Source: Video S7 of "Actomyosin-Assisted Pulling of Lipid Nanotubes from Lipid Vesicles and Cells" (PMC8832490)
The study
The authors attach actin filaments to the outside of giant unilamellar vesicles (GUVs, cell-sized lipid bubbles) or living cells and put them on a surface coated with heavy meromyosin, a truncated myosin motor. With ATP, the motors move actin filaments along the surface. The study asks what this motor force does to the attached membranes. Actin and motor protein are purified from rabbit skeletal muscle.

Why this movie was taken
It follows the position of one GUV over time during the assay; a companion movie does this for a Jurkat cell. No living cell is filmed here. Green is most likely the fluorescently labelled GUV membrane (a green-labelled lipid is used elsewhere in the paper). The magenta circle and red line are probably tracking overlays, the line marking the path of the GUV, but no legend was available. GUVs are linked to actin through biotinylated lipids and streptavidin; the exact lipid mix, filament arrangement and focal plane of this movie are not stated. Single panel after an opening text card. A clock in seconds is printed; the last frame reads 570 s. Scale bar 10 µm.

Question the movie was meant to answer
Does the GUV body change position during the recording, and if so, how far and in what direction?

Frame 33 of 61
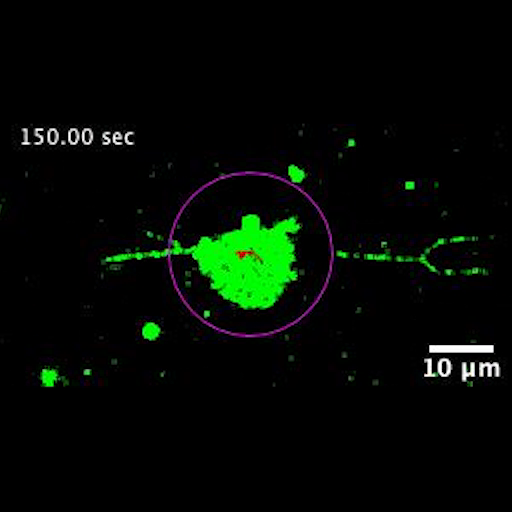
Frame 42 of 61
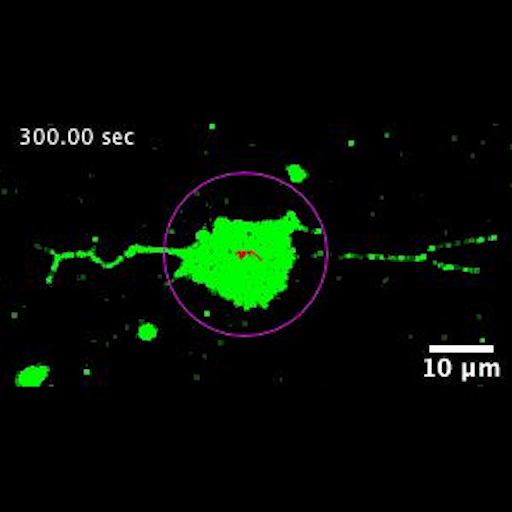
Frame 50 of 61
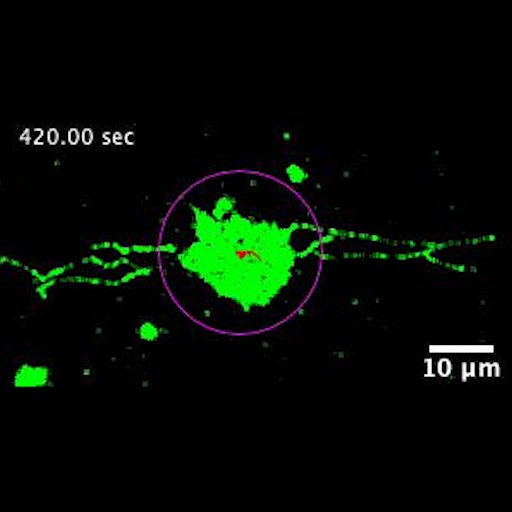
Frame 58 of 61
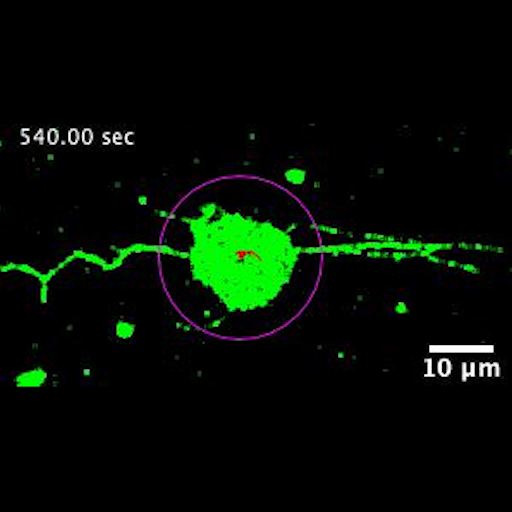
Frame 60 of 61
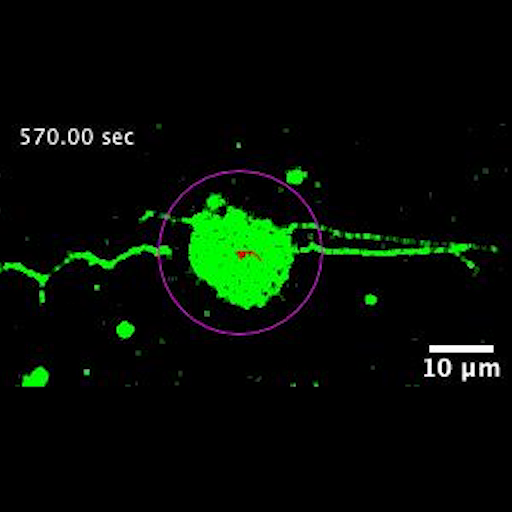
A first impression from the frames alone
Acute fork on one side, roughly 120-degree junctions on the other: junction geometry may report which nodes are held. Seen: by 240-300 s the original fork opens only about 30 degrees and its junction holds for minutes, then zips outward by about 5 µm at 540-570 s while the branch ends stay put. On the opposite trunk, the side-branch junction at 360 s and the distal fork at 540-570 s have arms roughly 100-135 degrees apart. Known: three free fluid tubes of equal tension balance at about 120 degrees, and a narrower fork should zip. Inference: the acute junction was pinned until late, while the other nodes are close to force balance, so angles could map held and free junctions without an actin label.

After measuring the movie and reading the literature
Narrow tube fork versus wide junctions, cause untested
Lipid tubes pulled from one vesicle form a narrow fork on one side and wider, more balanced junctions on the other, but whether angle tells held junctions from free ones was not testable here, and one wide junction in another movie behaved as if it was held.

What the idea needs could not be tested: there is no actin label, tube tension and number are unknown, and the one many-junction test, in Video S4, re-found only 26-41% of junctions and gave a weak trend. What follows rests on one vesicle, with one acute fork and two wide nodes, and one site in S4.

Myosin-driven actin filaments draw thin lipid tubes from a vesicle. On the right, a fork opens 63-80° at 150 s and about 41-52° from 240 to 390 s, around a node that hardly moves. The quoted 30° is the chord to the tips. Its branches are curved, wide near the node and nearly parallel further out; since tense free tubes should be straight, holding along their length is inferred. On the left the junctions are wider, but 'about 120 degrees' fits only 5 of 15 measurements; the others have one gap of 72-99°.

The one zip is real: the apex moves 5-6 µm between 540 and 570 s. It is not a clean release. Tubes had been growing along the same trunk since 360 s, trunk signal rose severalfold, and the upper branch was replaced, two tips coexisting at 510 s. Remodelling and pin release cannot be separated.

Does 120° mean free? One S4 site suggests not. A third arm is present in frames 50-53 and gone in 54-61, yet the bend stays at 112-132° in 7 of those 8 frames and hardly moves. The bend was there before the arm came, so this may be an attachment on which a tube landed. In the main movie a left V-bend sits at one place in 9 of 11 time points, the rest obscured, but a third tube is not cleanly excluded in three of them, and the side-branch site gave no usable test. The left distal node did move early on, as the first reader's view would expect.

Time is uncertain: the same vesicle in Figs 2e and S9a is labelled 37.5-40 s where this clock reads 420-570 s.

The paper mentions remodelling, counts branches and measures lengths; none of the figures opened (2, S3, S4, S6, S9) measures angles. The 120° balance and reading departures as uneven tension are established for the endoplasmic reticulum, as is pinning that slows junctions. What is left is one small example in a motor-pulled vesicle network. Raw two-colour movies with labelled actin would decide.

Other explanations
1. First reader's model (acute = pinned then released; near-120° = free). For: 1 static acute fork, then 1 zip; the left distal node was mobile while wide. Against: trunk and branch changed before the zip; 1 S4 bend outlasted its third arm; left nodes are near balance in only 5 of 15 fits. About 15% as stated.
2. Unequal tension or bundled tubes. Geometry: a 45° opening at balance needs the trunk to pull about 1.85 times each branch; a two-tube trunk would do it. Tube number unresolved, display saturated. About 20%.
3. Crossing or side-by-side tubes rather than a junction. Likely part of the picture after 420 s, when several tubes overlap; early it looks like one Y, though Fig. S9a at t=0 shows a hairpin without visible trunk. About 15% early, 50% late.
4. Measurement artefact (dashes, compression, saturation): limits precision, but unlikely to make the whole side difference (synthetic test). About 5%.
Not mutually exclusive.

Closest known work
Nearest: PMC8355327 (passages opened). ER three-way junctions peak at 103° and 156°, and departures from 120° are read as uneven tension. Same idea, many junctions, in cells; it does not follow a motor-pulled fork that closes.
PMC10339789 (passages opened): equal-tension fluid tubes balance at 120°; theory for ER.
PMC11494354 (passages opened): ER as liquid network, angles centred at 120°, pinning lowers junction mobility; angle not used to find pins.
PMC8832490 (source, opened): remodelling stated, angles not analysed.
Left as new: one example in an actomyosin-pulled vesicle network. Older work on zipping nanotube Y junctions is remembered only and was not found.

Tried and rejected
Fits with arms under 2 µm fail the synthetic test. First S4 detector crashed; the repaired one re-finds too few junctions. Left side-branch before/after test: third-arm signal never fell clearly, no result. Left V-bend ray fit unstable in about half the frames; ridge positions used instead. S4 fits after frame 61 become erratic and are not used. Trunk brightness as a tube count: saturated. Video S6: no forks.

